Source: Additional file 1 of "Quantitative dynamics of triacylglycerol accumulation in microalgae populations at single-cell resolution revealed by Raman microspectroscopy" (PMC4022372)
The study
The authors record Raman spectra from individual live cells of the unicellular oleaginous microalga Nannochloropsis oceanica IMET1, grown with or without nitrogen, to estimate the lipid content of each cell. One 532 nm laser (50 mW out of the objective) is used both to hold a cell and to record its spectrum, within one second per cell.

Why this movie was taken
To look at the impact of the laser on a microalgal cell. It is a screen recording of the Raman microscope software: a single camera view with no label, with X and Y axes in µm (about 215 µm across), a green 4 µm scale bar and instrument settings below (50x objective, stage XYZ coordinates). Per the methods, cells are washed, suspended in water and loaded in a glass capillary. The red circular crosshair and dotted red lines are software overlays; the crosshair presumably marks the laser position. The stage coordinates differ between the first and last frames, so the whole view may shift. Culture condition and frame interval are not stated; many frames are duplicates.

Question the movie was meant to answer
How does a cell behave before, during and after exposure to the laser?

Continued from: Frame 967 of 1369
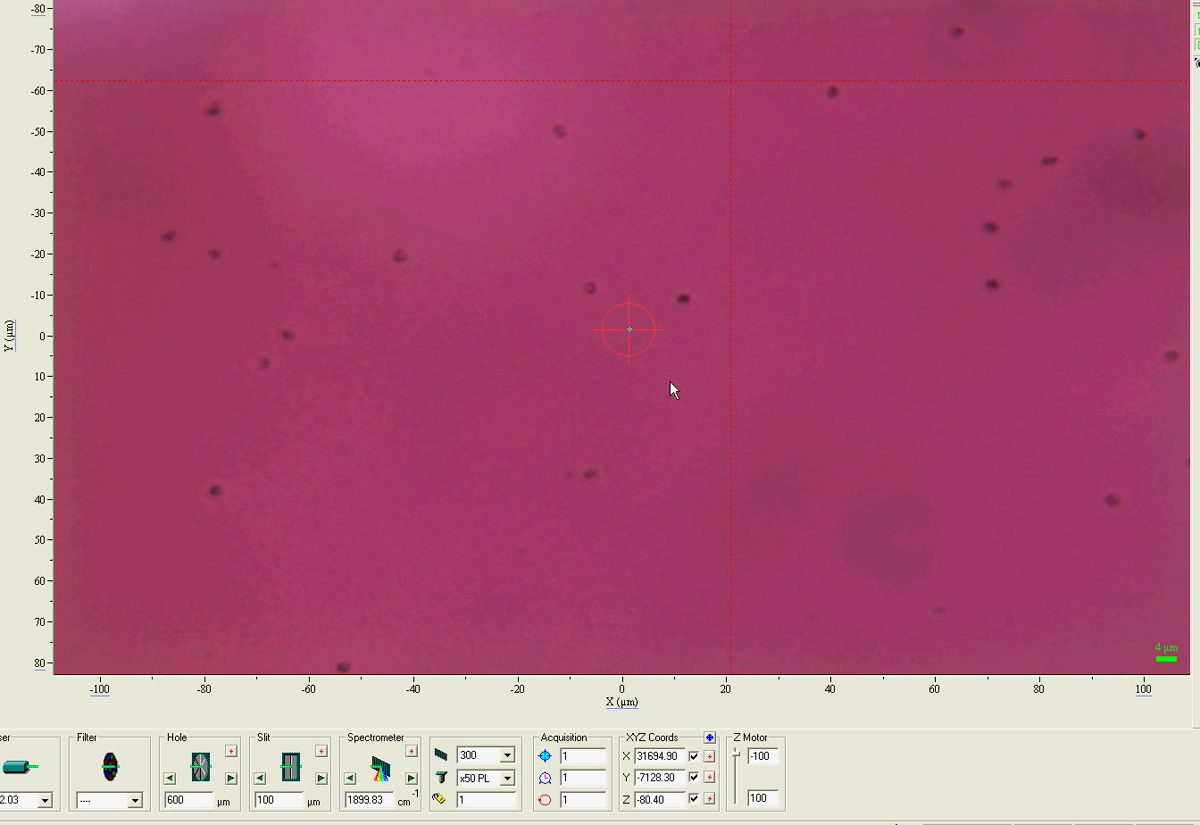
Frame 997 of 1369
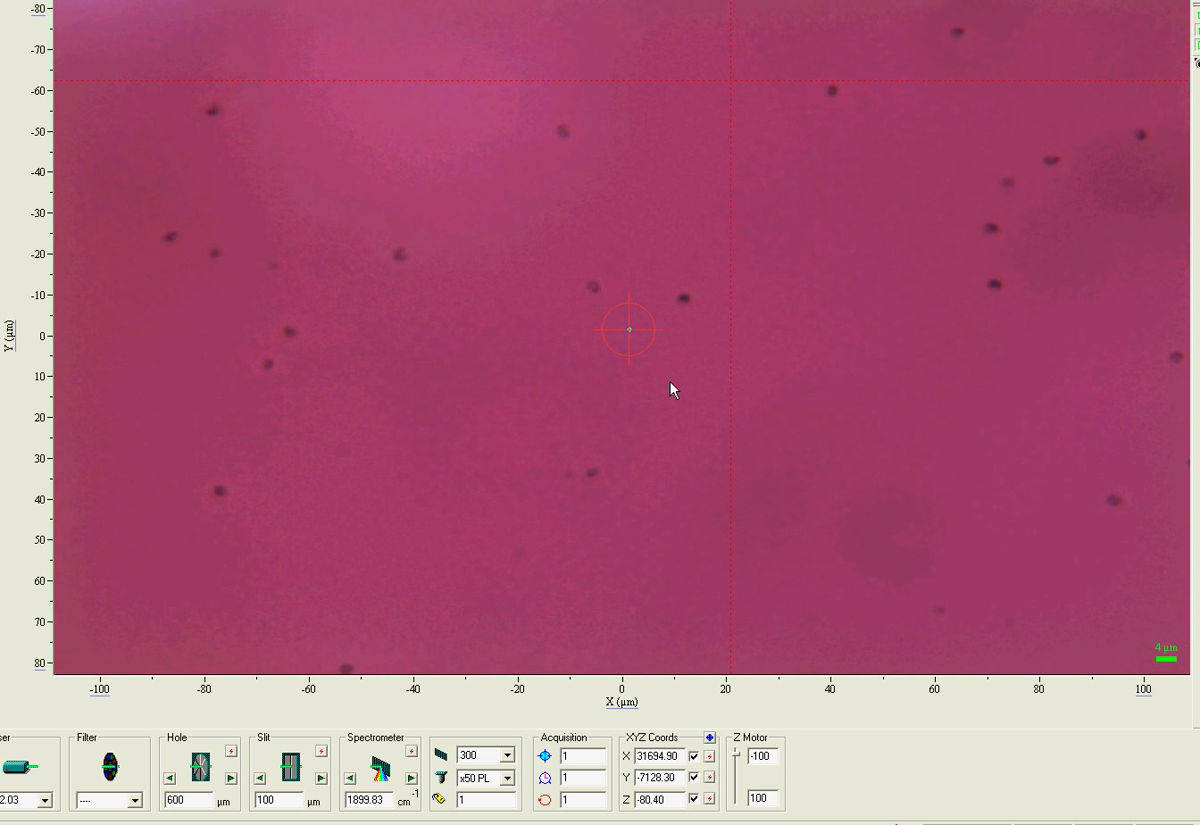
The cells are again drifting passively and unevenly, with no cell under the laser. The exposed cell, the cell well above it and several others near both edges creep about 0.5–0.9 µm to the right, while others, including one above and left of the crosshair, stay put. The faint mark beside the cell below the crosshair also stays fixed as that cell edges away, which supports its being dirt and makes image displacement unlikely. Slow residual flow acting on cells at different depths or in contact with the wall, plus Brownian jiggling, could explain the spread.

The exposed cell gains only about 0.3 µm on the crosshair, to roughly 12 µm. It moves sideways with the drift and not down toward the focus, and distant cells move as far, so this is not attraction. It moves as readily as cells that were never exposed, so no lasting attachment remains. It is still ring-like, which defocus or loss of pigment from its centre could both produce.

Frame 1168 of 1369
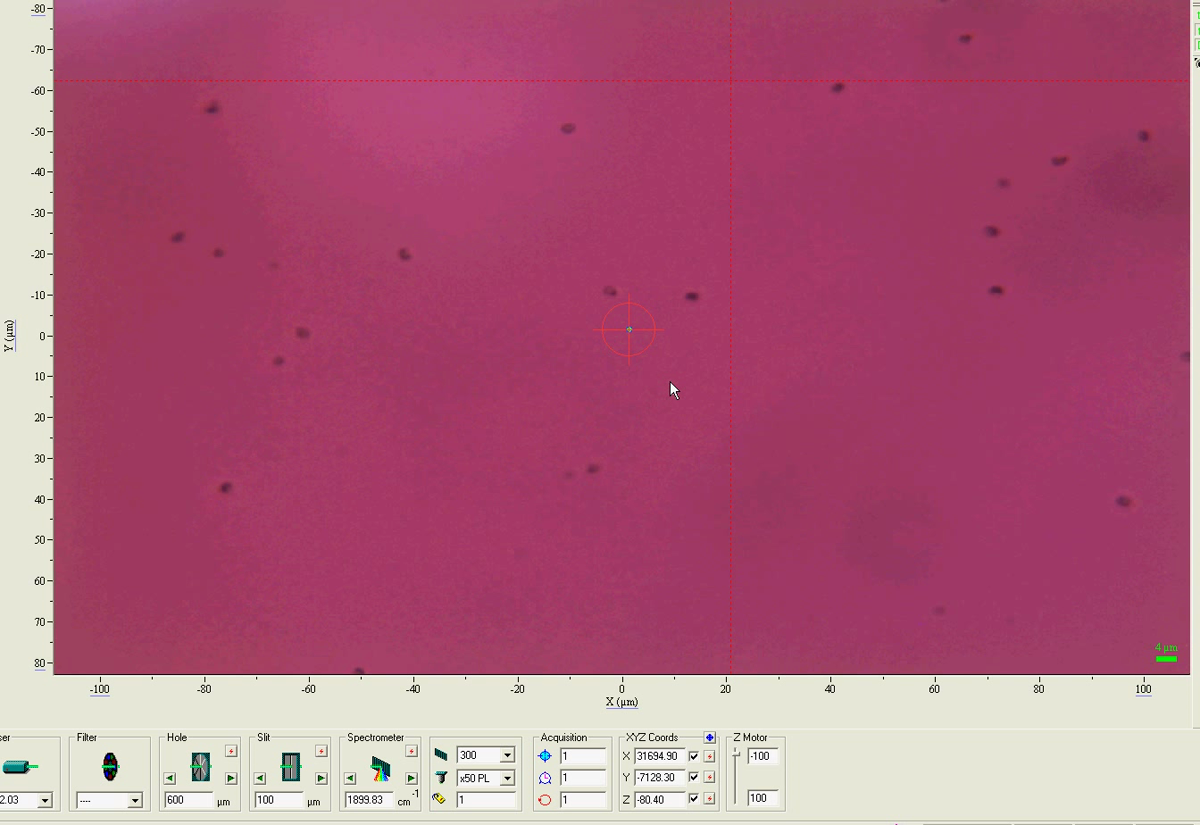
The cells are still suspended and drifting, and for the longest stretch since the stage move nothing marks any of them as held. Most creep gradually to the right by about 0.5–2.5 µm, while one near the upper left stays put and one at the right slips back about 1 µm. Small moves up or down differ between cells, as Brownian jiggling would produce, and the faint marks and stage readout do not change, so this is motion in the water.

The exposed cell now moves farthest of all, about 3 µm sideways and 1 µm down, although it had been the most static cell while at the focus. Attraction is a poor explanation: it goes from about 12 to 10 µm from the crosshair centre, well beyond a tight focus, without a final rush inward, and cells over 60 µm away move about 2.5 µm the same way. Its neighbour drifts outward to between 14 and 15 µm. It has probably reached a depth where the water moves faster. Its outline changes between ring-like and two-lobed, which suggests that it turns freely or changes depth.

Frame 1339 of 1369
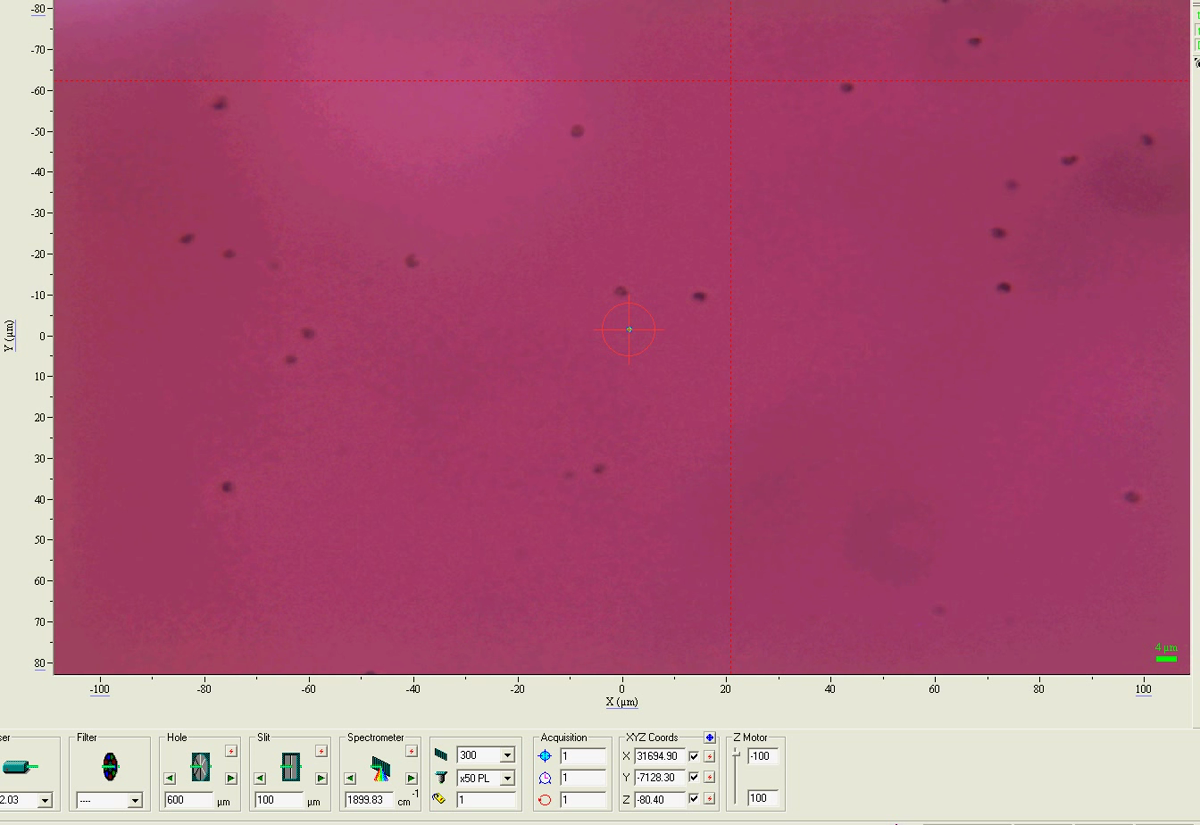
The cells are still carried passively through the water, and none is held. Most creep about 1–2 µm to the right, gradually, while one at the lower left barely moves. Two cells left of the crosshair drift at different speeds, so their gap narrows, and one slips out past the right edge. The faint marks and stage readout stay put, so this is still slow flow acting unevenly, probably through differences in depth or wall contact, with Brownian jiggling added.

The exposed cell moves about 2 µm sideways but does not descend measurably toward the focus, and ends about 9 µm from the crosshair centre. Its neighbour, on the other side, drifts outward, and distant cells keep pace, which argues against optical pull. The exposed cell looks slightly darker, probably through a change in depth or orientation. Bleached pigment would not return so readily, so at least part of its paleness on leaving the focus was probably optical rather than chemical.

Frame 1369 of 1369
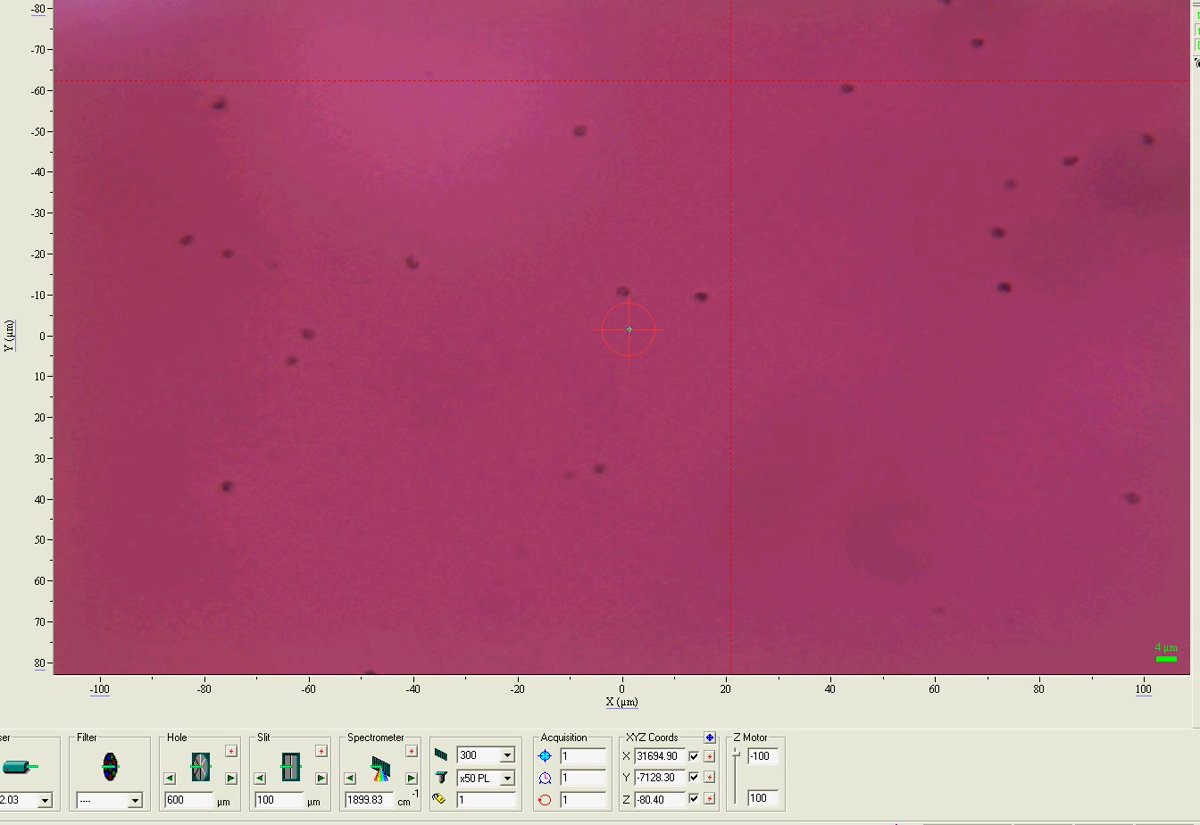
The cells end the movie as they began, suspended and unheld. The exposed cell, its neighbour and two cells higher in the view edge about 0.4–0.5 µm to the right, while most hold station. This fits weak, uneven drift, although steps this small are near the measurement limit. The exposed cell remains about 9 µm from the crosshair centre, and the circle is empty.

Across the movie, this cell drifted and jittered before exposure, glowed and then faded as it reached the focus, stayed pinned there through the dark period, and moved freely again after the stage carried it away. It kept its outline and did not burst, so no gross damage or lasting hold is visible. Loss of its glow indicates bleached pigment, probably chlorophyll, so photosynthesis may be impaired, but neither that nor membrane injury or survival is reported here. Wall contact could have helped to hold it, and the time at which the beam was turned off is not shown.

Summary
*Nannochloropsis oceanica* cells lack flagella in vegetative form, so flow, Brownian motion, the stage or optical force must move them. A focused 532 nm beam can hold a cell because its contents refract more than water; pigments absorb some of the light.

In frames 1–202, cells drifted slowly and unevenly and jittered. A stage move then carried one cell to a point 3 µm from the crosshair centre, probably the true laser focus. From frame 223 it glowed there, mainly at long wavelengths, and the glow faded with a half-time of about 15 frames, leaving the usual dark body by about frame 300. The cell then stayed nearly motionless. The camera picture was frozen from about frame 352 and dark by frame 424. Stored spectra dominated by lipid and protein CH bands were shown at frames 562–640. When the light had returned and the picture settled (frame 784), the cell was within about 0.3 µm of its earlier place, while the other matched cells had drifted 1–7 µm. It stayed pinned until a second stage move (frames 862–877) carried it out. It then drifted and jittered freely until frame 1369.

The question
Before exposure (frames 1–202), the cell behaved like its neighbours, stepping about 0.3 µm between camera updates. During exposure (from about frame 223), its pigment, probably chlorophyll, fluoresced and bleached, and its steps fell to about 0.03 µm in frames 286–340 and 784–850, against 0.1–0.2 µm for most others. This is best explained by the beam trapping it or pressing it against the wall. Wall sticking alone is less likely, because it came free when it left the focus, but is not excluded. After exposure (from frame 862), it was intact, unheld and mobile. It did not burst. Heating, viability and photosynthesis are not measured, and the time at which the beam was turned off is unknown.

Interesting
First, the glow faded within tens of frames while the cell stayed in place, and it did not return. Photobleaching explains this best; confidence is fairly high, although a dimmed beam is possible. In other 532 nm work, algae are bleached deliberately before spectra are taken (PMC4595058), and carotenoid bands are likewise not evident in the frame 562 spectra. Successive short spectra from first exposure, with logged beam power, would test it.

Second, the cell changed from the most static to the most mobile. It moved about 0.2 µm between frames 421 and 784, against a mean of 3.5 µm for the others, but 7.7 µm between frames 877 and 1369, more than any other tracked cell. Radiation pressure may have moved it to a depth with faster flow; confidence is low. Depth-resolved tracking with the beam on and off would test this.

Third, the cell was paler and ring-like on leaving the focus, then partly darkened. Pigment loss or depth could explain this; confidence in pigment loss is low, because unexposed cells vary by comparable amounts. Chlorophyll fluorescence and a viability stain would separate them.

Fourth, trace 1_3 has a stronger 2850 cm⁻¹ band relative to 2935. This could mean more lipid or a focus nearer a droplet; confidence is low. Mapping identified cells with a lipid dye would test it.

